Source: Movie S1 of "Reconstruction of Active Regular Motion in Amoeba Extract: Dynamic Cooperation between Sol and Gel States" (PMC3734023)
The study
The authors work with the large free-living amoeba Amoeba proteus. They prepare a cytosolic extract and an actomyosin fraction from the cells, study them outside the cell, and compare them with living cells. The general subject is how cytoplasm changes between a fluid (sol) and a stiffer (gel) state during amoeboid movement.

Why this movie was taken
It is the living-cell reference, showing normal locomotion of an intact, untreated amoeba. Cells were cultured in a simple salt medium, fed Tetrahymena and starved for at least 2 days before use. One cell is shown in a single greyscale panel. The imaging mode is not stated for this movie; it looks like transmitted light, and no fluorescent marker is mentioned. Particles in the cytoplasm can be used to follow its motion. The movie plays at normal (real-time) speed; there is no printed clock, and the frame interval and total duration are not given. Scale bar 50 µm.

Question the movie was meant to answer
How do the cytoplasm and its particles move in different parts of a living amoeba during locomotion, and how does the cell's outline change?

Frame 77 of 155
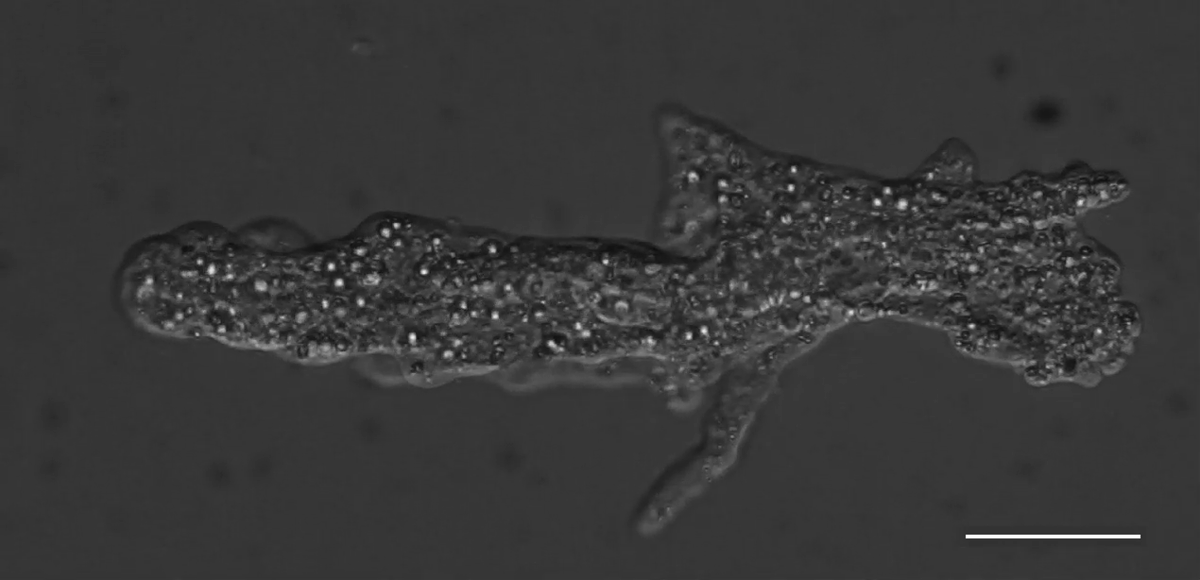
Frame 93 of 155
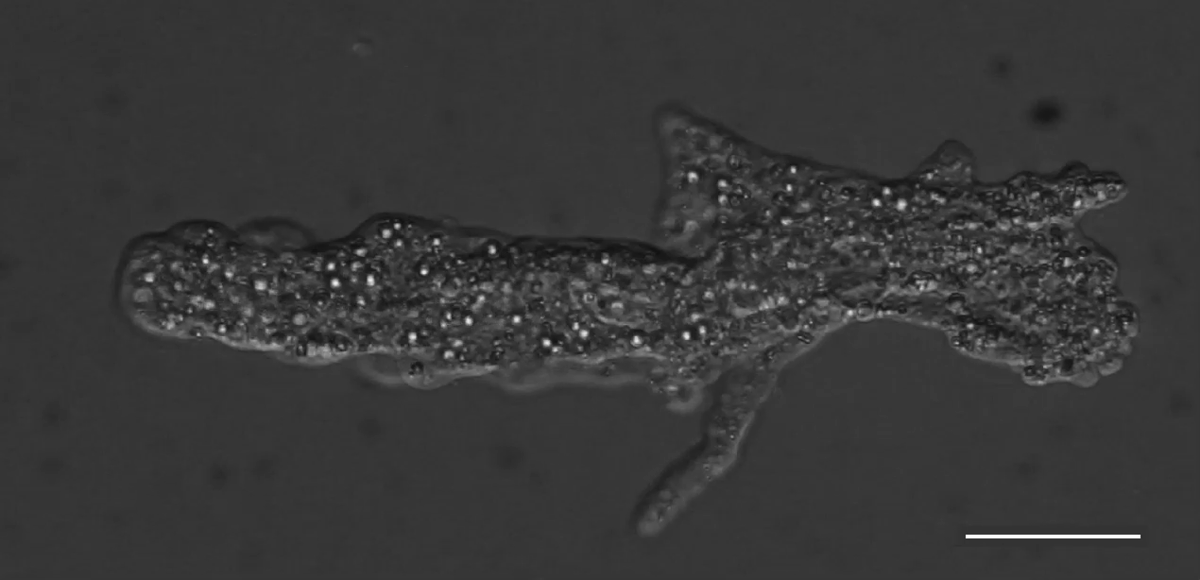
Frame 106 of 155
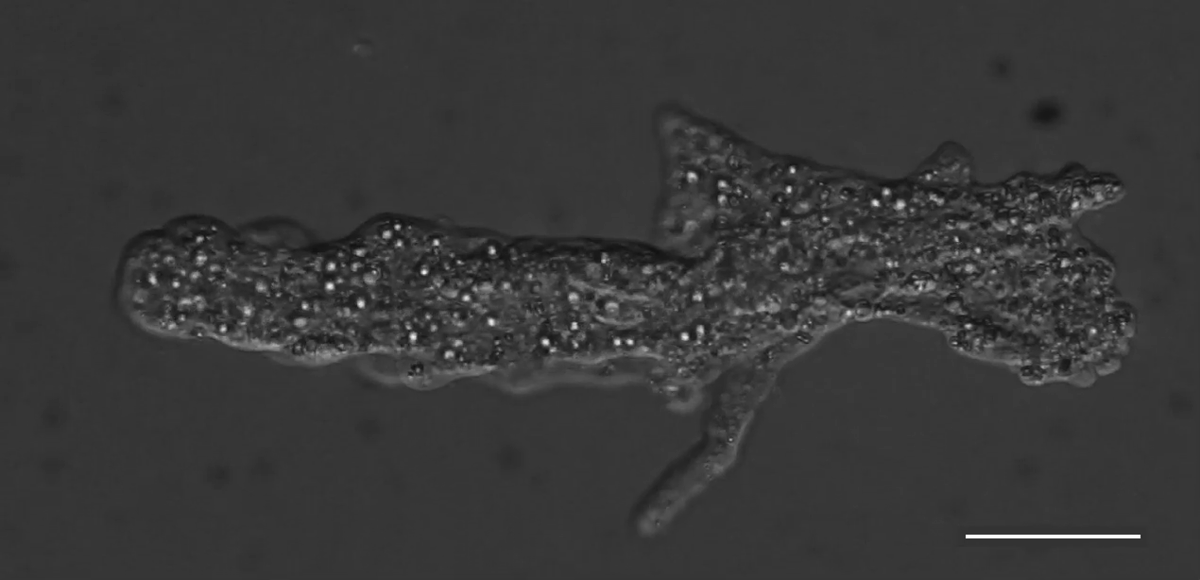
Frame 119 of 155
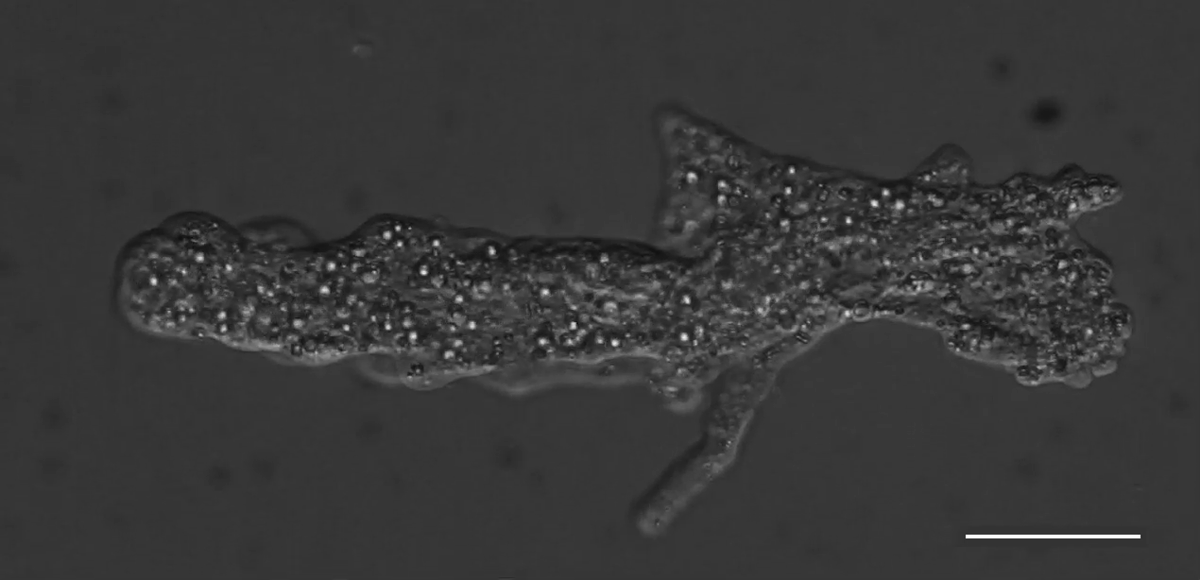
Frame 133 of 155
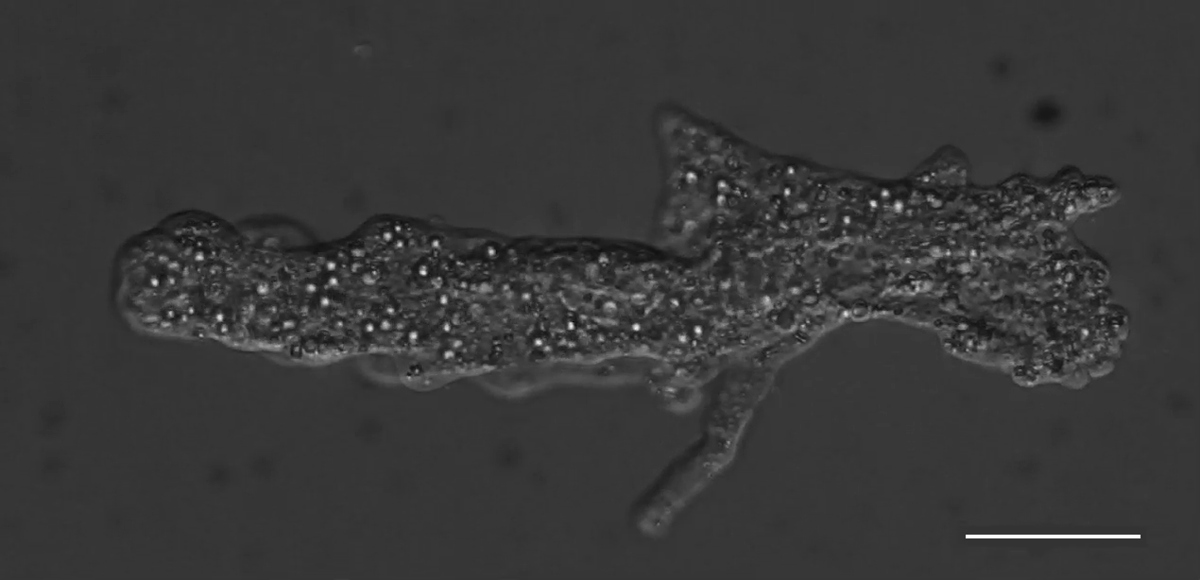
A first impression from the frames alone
A wall granule stays fixed for over 100 frames, then lets go while neighbours creep or stay fixed. Seen: a bright granule holds its place to about frame 113, then joins the stream and travels about 10 µm by frame 133. Granules a few micrometres away remain fixed or creep 2–4 µm. Known: wall gel is usually described as turning to sol at the uroid. Inference: the inner face of the wall may yield locally along the trunk, as a weakly cross-linked layer that turns over or fails under drag. A widening stream or a small change of depth into faster fluid could look the same.

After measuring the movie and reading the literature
Amoeba granule sits still, then joins the stream
In one crawling amoeba, a granule held still within flowing cytoplasm abruptly joined the stream as a faster lane of flow shifted onto its neighbourhood, but many other still granules felt similar speed-ups and stayed put, so the cause is open.

A crawling Amoeba proteus is pictured as a tube of stiff cytoplasm with fluid running forward inside, softening mainly at the tail. The first reader saw one granule along the trunk sit still and then join the stream, and suggested that the wall's inner face yields locally.

The event is real, in one granule of one cell. At x=360, y=302 it keeps its place to within a micrometre until frame 113, then leaves abruptly at about 0.45 µm per frame, reaching about 10 µm by frame 133 when followed by eye. Two details change. The image nearly vanishes at frames 17-24, so only about 88 frames of hold are secure. And it is not at the side boundary but near the projected midline; if a wall held it, that was the roof or floor, which this movie cannot resolve.

The strongest test of a cause came out against a simple one. Among 55 granules held for at least 50 frames beside moving cytoplasm, 2 were seen to leave. A surge in nearby flow was found for 1 of those 2, and for 24 of the 53 not seen to leave; 12 of the 19 held to the end stayed put despite one. A surge is therefore not enough to free a granule. The test is weak, since many held granules lie near the side walls and two releases are few.

For this granule alone, the local history is suggestive. A fast front appeared upstream by frame 98, came closer by 102-106, and the granule left at 114. Texture 8-16 µm upstream rose from about 0.35 to 1.0 px per frame while the lane above slowed and the rear stream did not rise. Immediately upstream the rise was smaller and brief, and the lane below had once run nearly as fast, at frame 90, without release. The side walls stayed still and the outline hardly changed. The second release, at about frame 58-60, had only a gradual rise nearby.

So a hold, an abrupt departure and a shifting lane are seen. That the lane caused the departure, and that gel yielded, are untested. A stagnant pocket, a change of depth or spontaneous softening fit too.

The source paper tracks this same cell over one second (Figure S1) and argues from averaged profiles that shear turns gel to sol in living cells (Figure 4C). It does not show a release in time. What is left is a small timed instance, consistent with the paper's idea but not evidence for it. Depth-resolved imaging with a gel marker would decide.

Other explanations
1. Depth: the granule moved from roof or floor into the stream, or tumbled. For: midline position; fading and shape change at frames 17-24 and 118-128; other fixed granules are crossed in projection by moving ones (x~412). Against: brightness steady before release; nearby texture also sped up. About 35%.
2. Granule parked in a stagnant pocket that the lane swept through, with no gel involved. For: measured lane shift. Against: hold of <1 µm while texture 5 µm away moved. About 30%; overlaps the best explanation as to trigger.
3. Spontaneous or chemical local softening, with the lane coincidental or a result. For: surges do not pick out releases. Against: fast front was seen upstream 10-15 frames earlier. About 20%.
4. Contact with a following particle: a faint blob reaches its upstream side at about frames 113-116. About 10%.
5. Codec, drift or tracker swap for the release itself: under 5%; identity before frame 25 uncertain.
These overlap and need not sum to 100%.

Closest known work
Nearest: PMC3734023 (opened, the source): same cell, same idea that shear turns gel to sol, from averaged profiles. Left as new: only a timed record of one granule's hold and release, with a local lane shift, and a count showing that surges do not predict release. PMC6478327 (opened, passages): Physarum, channels created by pressure-driven flow through more stationary ectoplasm; different organism, no granule release. PMC9986612 (opened, passages): A. proteus light sheet with mitochondria in the cytoplasmic gel as references; no release in the passages read. PMC12854278 (opened): A. proteus extract, particles moving together in an unseen semirigid structure. PMC13640693 (not opened, abstract opening only): local fluidization of cytoplasmic gel in embryos. Classic work by Mast and Allen is recalled, not opened.

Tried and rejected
Surge as a general predictor of release: tested on 55 held granules and not supported. Limits of that test: many of the 53 lie near side walls, where a nearby surge may not reach them; tracks that end may hide missed releases; the surge threshold is my choice; and with only 2 releases it cannot show enrichment or exclude it. It missed the gradual rise near track 5. Automatic count of releases and captures from all tracks: dozens of hits that depend on threshold, many on short or jumpy tracks, so not used as a rate. PIV next to the granule was contaminated by the moving granule; replaced by clipped texture velocity. The printout cut off in a check was redone in a check. The first version's 75% for flow as cause was too high and is lowered. No shear rate in s^-1 is claimed, as the frame interval is not given. Ten searches found no report of single-granule release along an amoeba trunk in the open papers reached.

